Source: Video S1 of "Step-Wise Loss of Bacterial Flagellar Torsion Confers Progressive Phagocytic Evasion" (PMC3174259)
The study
The authors compare swimming and non-swimming strains of Gram-negative bacteria, mainly Pseudomonas aeruginosa, and test whether flagellar motility affects how phagocytic cells bind and take up bacteria that are not coated with opsonins.

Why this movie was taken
It is the wild-type half of a live-imaging pair; the companion movie uses a flagellated, non-swimming mutant (motABmotCD) at an equalized bacterial concentration. Here, wild-type P. aeruginosa PA14, which has one polar flagellum and can swim, is flowed at a constant rate over adherent peritoneal macrophages from C57BL/6 mice. Single panel: macrophages are seen by DIC (grey); bacteria constitutively express GFP (green). There is no dye marking the macrophage surface. Per the methods, bacteria in PBS were flowed at 50 mL/h for 20 min (about 10 bacteria per macrophage), followed by fresh media for 10 min. Swept field confocal microscope, 60X. Images every 5 s over 30 min, compressed for playback; many frames in the file are repeats. No clock or scale bar is visible in the first and last frames.

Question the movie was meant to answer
How do wild-type, swimming bacteria interact with macrophages under flow, and does their number or position on the cells change over time?

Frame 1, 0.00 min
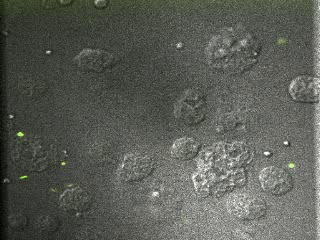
Adherent macrophages from the mouse peritoneum are about to meet *P. aeruginosa* PA14 carried past them in flowing buffer. Each bacterium can drive itself with one rotating polar flagellum, so swimming may add to flow in bringing it to a cell surface. With no opsonins deliberately coating the bacteria, the macrophages must rely on receptors that recognise bacterial surfaces directly. In phagocytosis generally, receptor engagement triggers actin-driven membrane extension around the particle, then closure into a phagosome. The experiment asks whether swimming bacteria bind, stay and accumulate under flow. Without a membrane dye, a GFP signal over a cell cannot by itself separate attachment from uptake.

At this moment the encounter has barely begun. The macrophages are scattered, some rounded and others flatter and irregular, with several packed into a clump; their granular interiors probably reflect vesicles and organelles. Only a handful of GFP-positive bacteria are present. One lies at the margin of a flattened macrophage and another close to a rounded one, while most macrophages carry none. Fainter, blurred signals are probably bacteria above or below the focal plane. A single frame cannot tell whether any bacterium is attached, swimming or drifting past.

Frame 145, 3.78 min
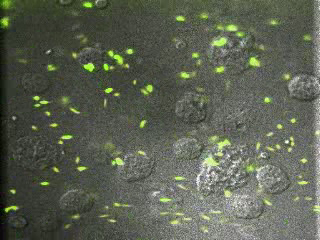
Wild-type bacteria now reach the macrophages in large numbers, and some are being held against the flow. Separate GFP signals climb from about three to nearly forty in the first 0.6 min, as the suspension arrives, then more slowly to about 65 by 3.78 min, while rods on certain cells also build up. Many rods between cells change position from frame to frame, so they are probably drifting, swimming or touching down briefly. By contrast, the flattened macrophage at upper left keeps bacteria along its lower margin from about 1.3 min, and two of them draw together by 3.2 min, perhaps because the cell edge moves beneath them. The large macrophage at upper right and the clump also carry more bacteria, while several neighbours remain nearly bare.

Uneven capture could reflect differences in receptor display, exposure to flow, or early binders helping others stick. One rod beside a flattened cell holds its place for about two minutes, probably on the substrate, so retention is not exclusive to macrophages. Uptake remains unresolved.

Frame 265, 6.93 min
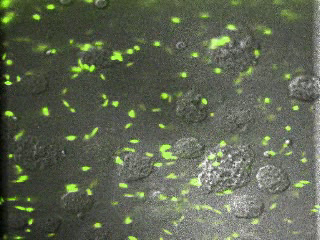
The bacterial population is still filling in around the macrophages, yet capture remains selective: separate GFP signals rise from about 65 to about 90 by 5–6 min and then level off, and roughly 40 of them hold their place for a minute or more, on cells and on bare substrate. The rounded macrophage at lower left gains a rod on its upper edge by 4.3 min and still has signal there at 6.9 min, joined by at least one neighbour. The granular macrophage near the centre gains one by about 4.8 min and also keeps it. Staying put for minutes under flow suggests adhesion, probably by receptors binding the unopsonised surface.

Binding is not always lasting. The clump's large patches give way to smaller, separate spots, through detachment, movement out of focus or uptake; the large macrophage at upper right loses a bright group from its lower edge but keeps its upper one. Several macrophages stay almost bare.

At least two rods stay on apparently bare substrate throughout, again showing that retention is not macrophage-specific. Beside the small oval macrophage one rod has been held since about 4.8 min; the cluster now around it is too recent to call bound.

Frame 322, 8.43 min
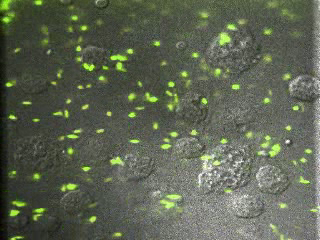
Capture has settled into rapid turnover around a small stable set of bacteria, as if many contacts stay weak and only a few become firm. The upper-left macrophage sheds several rods by 7.2 min yet keeps its V-shaped pair at the lower margin. The lower-left rounded cell, the granular central cell and the macrophage left of the clump also hold rods at their edges throughout. By contrast, the cluster beside the small oval macrophage shrinks by 7.4 min and leaves only a rod or two, so most of it was loosely held.

On the upper-right macrophage, the elongated bacterial patch becomes compact between 7.9 and 8.2 min. One end may have detached, or the cell may have drawn the bacteria inward; internalisation cannot be judged.

Substrate rods also persist, and another settles below the upper-right macrophage at 7.4 min and stays. The macrophages show no clear net gain, suggesting that losses roughly balance new binding.

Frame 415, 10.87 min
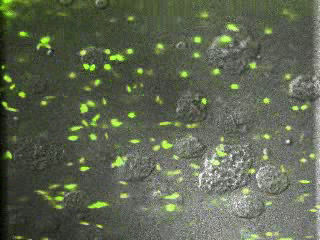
The macrophages still keep a small held set of bacteria while most others pass through. The free population swings from dense to sparse and back, yet the same rods stay on the lower-left rounded cell's upper edge, the granular central cell and the upper-left macrophage. That persistence fits adhesion better than chance arrivals. The upper-left macrophage's V-shaped pair opens into two separate spots by 10.87 min without leaving, perhaps because each rod pivots about its attachment point or the membrane moves beneath it.

The clump holds a group near its upper-left edge from about 10.05 min, and the upper-right macrophage holds a rod at its lower right from about 9.5 min. The upper-right macrophage's bright patch spreads out again by 9.24 min before becoming compact, so the earlier compaction is weak evidence of inward drawing.

The large cluster to the right of the clump is gone by 9.66 min. Several substrate rods remain fixed, and a second joins one below the far-right macrophage. The group beside the lower-left cell is too recent to call bound; uptake remains unresolved.

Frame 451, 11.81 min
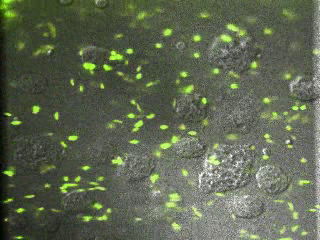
The lower-left macrophage now shows how brief most contacts are: the group beside its left margin, too recent to call bound at 10.87 min, has mostly gone by 11.18 min, while the rod at its upper edge stays. Several rods appear around that upper edge only at 11.81 min, so they may be new contacts or bacteria passing in a dense pulse. A firmly attached rod could slow or catch others, but that is a guess.

The longer-held bacteria keep their places on the granular central cell and the upper-right macrophage, whose lower-right rod has now lasted over two minutes. The upper-left macrophage's pair closes again by 11.65 min, so its opening was reversible, which fits pivoting rods or a shifting membrane and gives no evidence of uptake. By contrast, the patch on the macrophage left of the clump shrinks by 11.39 min but is larger again from 11.65 min, so members come and go around a held core; the clump's own group shrinks.

Many substrate rods also stay fixed, so bacterial surface adhesion probably contributes to retention alongside macrophage recognition.

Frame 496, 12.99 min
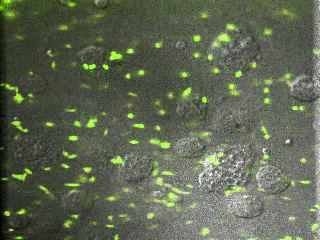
The lower-left macrophage does not keep its dense set of contacts: most rods around its upper edge are gone by 12.39 min, leaving one long rod. That rod lies slightly off the visible cell edge, so it may be held by the substrate or a thin, unseen cell margin, which makes my earlier reading of adhesion to the macrophage less certain. The large flattened macrophage at far left likewise meets several rods at 12.39–12.60 min but keeps almost none.

The upper-left macrophage's pair separates again by 12.39 min and stays as two spots beside a third, so these bacteria remain locally mobile while tethered. The granular central cell makes a real gain: a second signal over its upper-left edge is now held throughout, besides the older right-edge rod. The clump and upper-right macrophage keep their established groups.

The substrate also gains bacteria: a cluster between the two left-hand macrophages and the upper-left one appears by 12.02 min, holds its place and changes shape as other rods arrive, perhaps because early binders help others settle. Nothing here distinguishes binding from uptake.

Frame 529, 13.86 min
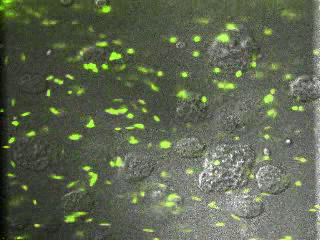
The lower-left macrophage loses its longest-lasting neighbour and returns to brief encounters. The site just above its upper edge carried signal in every image from about 4.3 to 13.2 min, which fits one long-held rod or a tethered group better than a run of chance visitors, although images taken seconds apart cannot exclude replacement. By 13.28 min a passing group is there instead, and only short visits follow, down to a faint rod at 13.86 min. So an attachment can last about nine minutes and still fail. Rods gather at the cell's lower edge from 13.70 min, too recently to call bound.

The clump also loses bacteria: the streak at its lower edge is gone by 13.28 min, and its upper-left group is down to one clear spot at 13.86 min. Detachment or loss of focus could explain this; uptake alone should not extinguish GFP so quickly.

Firmer attachments persist on the macrophage left of the clump, the upper-left cell, the granular central cell and the upper-right cell. The substrate cluster near the left-hand cells also stays fixed as neighbours change, reinforcing that some bacteria adhere without macrophages.

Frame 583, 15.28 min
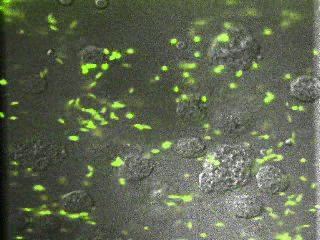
The upper-left macrophage makes the main gain of this interval: from about 14.1 min its lower-margin group widens by roughly half, with extra rods joining the long-held pair and staying to 15.28 min, while its right-edge group keeps its place. New binding beside bacteria already held could mean a locally adhesive stretch of membrane, sheltered flow or contact between bacteria.

Elsewhere a few bacteria hold while neighbours exchange within tens of seconds. At the lower-left macrophage, the lower-edge group disperses by 14.33 min, another gathers by 14.80 min and a string of rods lies there at 15.28 min, so this site is revisited repeatedly. The far-left flattened macrophage likewise meets a row of rods at 14.80 min and has lost it by 15.28 min. The patch left of the clump spreads into a curve and compacts again, suggesting a tethered cluster whose members pivot or exchange. The upper-right cell keeps its main patch and lower-edge rods, but its topmost signal fades; the central granular cell keeps its right-hand rod while its upper-left patch shrinks. Detachment or defocus could explain these losses.

The triangular substrate cluster stays fixed, and many rods surround it at 15.28 min, perhaps a passing pulse or early co-adhesion. The clump regains rods around its persistent spot, also too recently to call bound.

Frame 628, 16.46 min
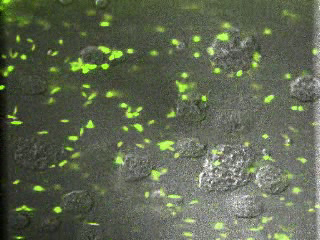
Swimming bacteria continue to visit in pulses, and each pulse leaves only a small remainder. The crowd around the triangular substrate cluster thins by 15.67 min and is mostly gone by 15.85 min, so most of it was passing or briefly touching down, which weakens my co-adhesion suggestion. The triangle and its neighbouring rod stay fixed, and a spot to their right, already held, gains a lasting companion by 15.85 min.

The macrophages repeat this sorting. The lower-left cell meets changing groups along its lower edge, then is bare by 16.46 min, while the clump falls back to a few small spots. The upper-left cell keeps its lower and right-margin groups, and the upper-right cell keeps its main patch and adds a right-edge signal that lasts from about 15.85 min, a modest gain.

New groups beside the upper-left and central granular cells appear only at 16.46 min, too late to call bound. Contacts probably remain reversible until enough adhesive bonds form; uptake remains unresolved.

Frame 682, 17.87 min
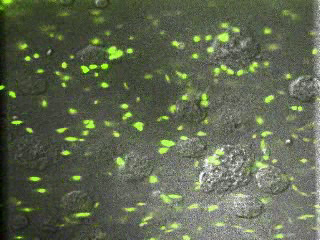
The upper-right macrophage now gains bacteria, a clearer case of accumulation than its earlier single additions. By 17.40 min separate rods line its lower margin, and most keep their places to 17.87 min; another spot holds beside its upper-left edge. Spacing along the rim suggests rods bind the cell directly, at scattered receptor sites, instead of sticking to one another, although slower flow near the cell edge could also help.

The upper-left macrophage keeps little of its 16.46 min crowd. Most of that has left by 16.93 min, leaving three rods on its lower margin and a right-edge group that draws together by 17.87 min. The central granular cell loses the group above it but keeps its right-edge signal, now a pair. Rods around the lower-left cell at 16.69 min are almost gone.

Bacteria also lodge between the clump and its right-hand neighbour from 17.17 min. The clump's brighter spots at 17.87 min are too recent to call bound. The triangular substrate cluster persists, and uptake remains unresolved.

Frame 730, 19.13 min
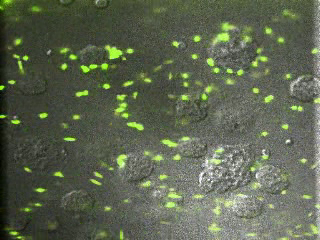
The upper-right macrophage is consolidating its earlier gain. Spaced rods keep their places along its lower rim, one joins the lower-left rim from about 18.71 min, and others sit up the right side, though those still shift. Contacts spread around the perimeter fit receptor sites distributed over the cell.

The upper-left macrophage shows how sharply its bacteria divide into held and passing: three lower-margin rods and the compact right-edge group stay, while visitors at its upper-left edge at 18.08 min and the crowd beside it at 18.92 min mostly leave within one sampled interval. The clump's two spots, too recent to call bound before, have now lasted over a minute, so adhesion is likely.

Retention is not one-way. The central granular cell loses one of its right-edge pair and a patch at its lower left, keeping its upper-left spot, and most bacteria lodged beside the clump disperse. On the substrate, the triangular cluster, fixed for about six minutes, is gone by about 18.4 min, so even a group lasting minutes can detach. Meanwhile a small group between the upper-left and central cells grows and persists. Uptake remains unresolved.

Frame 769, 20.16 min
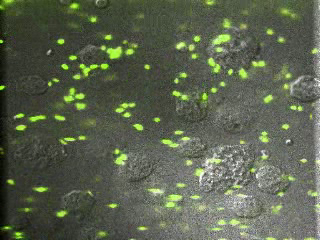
The macrophages keep recruiting a few bacteria onto sites that already hold some. On the macrophage left of the clump, a rod settles just above the long-held patch by 19.32 min and stays, while the patch grows and changes shape beneath it. A locally sticky receptor-rich region, sheltered flow or contact with bound rods could explain this. The small oval macrophage keeps rods at its left margin as neighbours exchange, and the central granular cell keeps its top and right-edge rods.

The upper-right macrophage retains its lower-rim rods but loses most of those higher on its right side, so its earlier spread around the perimeter was only partly stable. The lower-left macrophage meets a column of rods at 19.63 min that is gone by 19.82 min.

On the substrate, the small group between the upper-left and central cells outlasts a passing crowd. Free bacteria remain numerous, but exchange may be starting to ease: about 50 new signals appear per half minute, against nearly 60 at 17.5–18.5 min, as the planned change to fresh medium comes due. Uptake remains unresolved.

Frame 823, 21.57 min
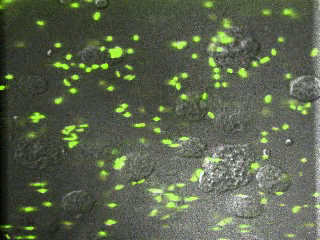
Many bacteria now stop exchanging and stay put, on macrophages and even more on the substrate. New signals per half minute fall to about 25–30, half their number before 19 min, while signals held for a minute rise from about 40 at 19 min to over 70 by 21 min. This coincides with the planned change to fresh medium, so supply is probably falling; settling could also reflect slower flow during the changeover. Most of the added held signal lies on bare substrate, so it need not involve macrophage receptors.

The upper-right macrophage is regaining bacteria around its perimeter, so sites that lost rods earlier can be filled again. From 20.87 min spaced rods run from its lower rim up the right side and mostly stay. A short column below its lower-left rim lasts equally long but reaches beyond the visible cell, so substrate adhesion or a thin, unseen margin may contribute. The upper-left macrophage keeps four rods below its lower margin, and a pair settles beside them from 20.87 min. On the macrophage left of the clump, the patch stays but the rod above it has faded by 21.57 min.

Beside the far-left macrophage, one held rod gains neighbours stepwise from 20.87 min, reviving the idea that early binders help others settle. Uptake remains unresolved.

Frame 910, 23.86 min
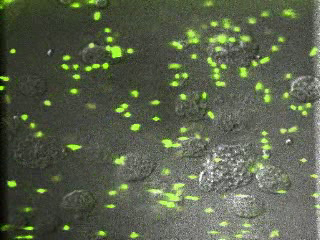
The exchange of loose bacteria has now largely died down around a larger held population. About 20 new signals appear per half minute, against 55–60 before 19 min, and clearly mobile signals fall from nearly 60 at 19 min to about 20, while about 75–80 stay fixed. Fresh medium, replacing the bacterial suspension, is the likeliest cause, although a slower flow could also quieten exchange.

The upper-right macrophage goes on accumulating bacteria. From 22.73 min a row of separate rods lies across its upper part, with more above its upper rim, and most remain to 23.86 min as the lower-rim rods persist. Some may lie on the substrate beyond the visible cell.

Beside the far-left macrophage, the group shrinks stepwise to one compact signal by 23.10 min, so the stepwise build-up I linked to early binders was mostly reversible. The clump's left-edge spot streaks at 22.34 min and is gone by 22.73 min, probably through detachment, and the patch on the macrophage to its left shrinks. The upper-left and central granular cells keep their established rods, while a column above the clump's right-hand neighbour fills from 22.34 min and lasts. Survivors are probably the more firmly bonded bacteria; uptake remains unresolved.

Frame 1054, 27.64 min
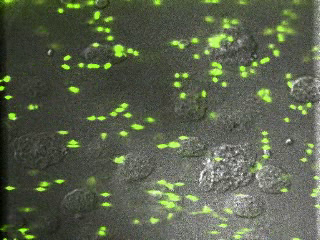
The held bacteria now dominate, as if many adhesive bonds anchor them while the loose population has drained away. New signals stay at about 20 per half minute, a third of the number before 19 min, and the fixed population does not fall. Rods on the upper-left macrophage's lower margin and right edge, the patch left of the clump, the central granular cell's two top rods and the column above the clump's right-hand neighbour all persist.

The upper-right macrophage redistributes its load: the row across its upper part thins from about 25.12 min, leaving a compact patch at its upper left by 27.01 min. Detachment of outer rods, or membrane movement gathering the others, could produce this. Its lower-rim rods stay, while a chain beyond its right side, lasting from 25.75 min, may be on substrate.

Beside the far-left macrophage, visitors at 25.12 min leave, but a second rod joins the held one by about 26.4 min and stays. Two rods right of the lower-left cell persist throughout, probably on substrate.

The few bacteria still arriving could be stragglers from the tubing or rods released upstream, so the decline in exchange seems lasting though incomplete. Uptake remains unresolved.

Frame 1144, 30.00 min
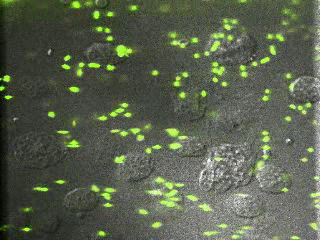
The run ends with a large, mostly fixed population: about 85 signals hold their place for a minute, roughly twice the number at 19 min, and only about 15 are clearly mobile. After the planned medium change, loose bacteria have thus largely disappeared while held ones remain.

The upper-right macrophage's bright patch breaks into separate rods between 28.03 and 28.82 min, and signal there declines. The bacteria gathered there were therefore partly loosely held, which weakens my suggestion that the membrane drew them together. Its lower-rim rods mostly stay, as do those on the upper-left macrophage's lower margin and right edge, the patch left of the clump and the central granular cell's two top rods, so these are probably anchored by multiple bonds. The upper-left macrophage's left edge has drawn in over the run, leaving some lower-margin rods just clear of the visible cell, so substrate may hold those.

On the substrate, one rod left of the group between the upper-left and central cells, held for about two minutes, is gone by 29.61 min. Beside the lower-left macrophage, the two held rods gain changing neighbours from about 28 min.

Only about a third of held signal now lies on or just beside macrophages, close to their share of the field, so final retention is not macrophage-selective overall. Wild-type bacteria arrive repeatedly and a minority stay; uptake remains unresolved.

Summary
Peritoneal macrophages must capture unopsonised *P. aeruginosa* directly from flow, probably through receptors recognising bacterial surfaces. Separate GFP signals climb from about three to nearly forty in 0.6 min and to about 90 by 5–6 min. The system then sorts them: most contacts last tens of seconds at most, while a minority hold for minutes, probably by forming several bonds.

From 6 to 19 min about 40–50 signals are held while as many or more exchange around them. The upper-left macrophage retains bacteria at its lower margin, which gains more from 14.1 min, and at its right edge. The upper-right macrophage accumulates spaced rods along its lower rim from 17.40 min. The lower-left macrophage keeps one signal above its upper edge for about nine minutes, then loses it. Around 20 min, when fresh medium was due, behaviour changes: new signals fall from 55–60 to about 20 per half minute by 22.5 min, while held signals nearly double to about 80, mostly by gains on the substrate. At 30.00 min about 85 are held and about 15 are mobile. Uptake is never resolved.

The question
The movie answers partly. Wild-type bacteria encounter macrophages repeatedly, mostly leave, and accumulate unevenly, clearest at the upper-left and upper-right cells; the clump holds only a few by the end. At 18–19 min about half the held signal lies on or just beside macrophages, which occupy about a third of the field; by the end the share is also about a third, because the late gains were mainly on substrate. Positions change through arrival, detachment, local pivoting and regrouping, while established margin groups largely stay. No sustained crawling or inward transport is evident. Without a membrane marker binding cannot be separated from uptake. In the companion movie of the non-swimming mutant, only about 5–15 signals appear per image for the first 22 min, with one to three held; both rise later, to about 30 and under 20. That fits swimming raising encounters with cells and substrate alike, but each strain is one field.

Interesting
First, exchange collapses near 20 min as held bacteria nearly double. I am confident of the change, not its cause: loss of supply explains fewer arrivals, but slower flow during the changeover, or the medium itself, might explain the settling. Tracer beads to record flow, and a switch to bacteria-free PBS, would separate these.

Second, neighbouring macrophages retain very different numbers, mostly at their margins. This could reflect receptor display, activation state, local flow or the focal plane. I am fairly sure of the difference, not its cause. Receptor staining, a membrane dye with z-stacks, and flow mapping beside tracked cells would test this.

Third, small groups recur at occupied sites, including the upper-left macrophage's right edge and the substrate below it. Early binders, perhaps using pili or the flagellum as adhesins, might catch others; division or a sticky surface could also explain this. Confidence is low because many groups dispersed, including a triangular substrate cluster lost after six minutes. Tracking two differently labelled strains, including pilus mutants, on cell-free and macrophage-coated surfaces would separate recruitment from division.

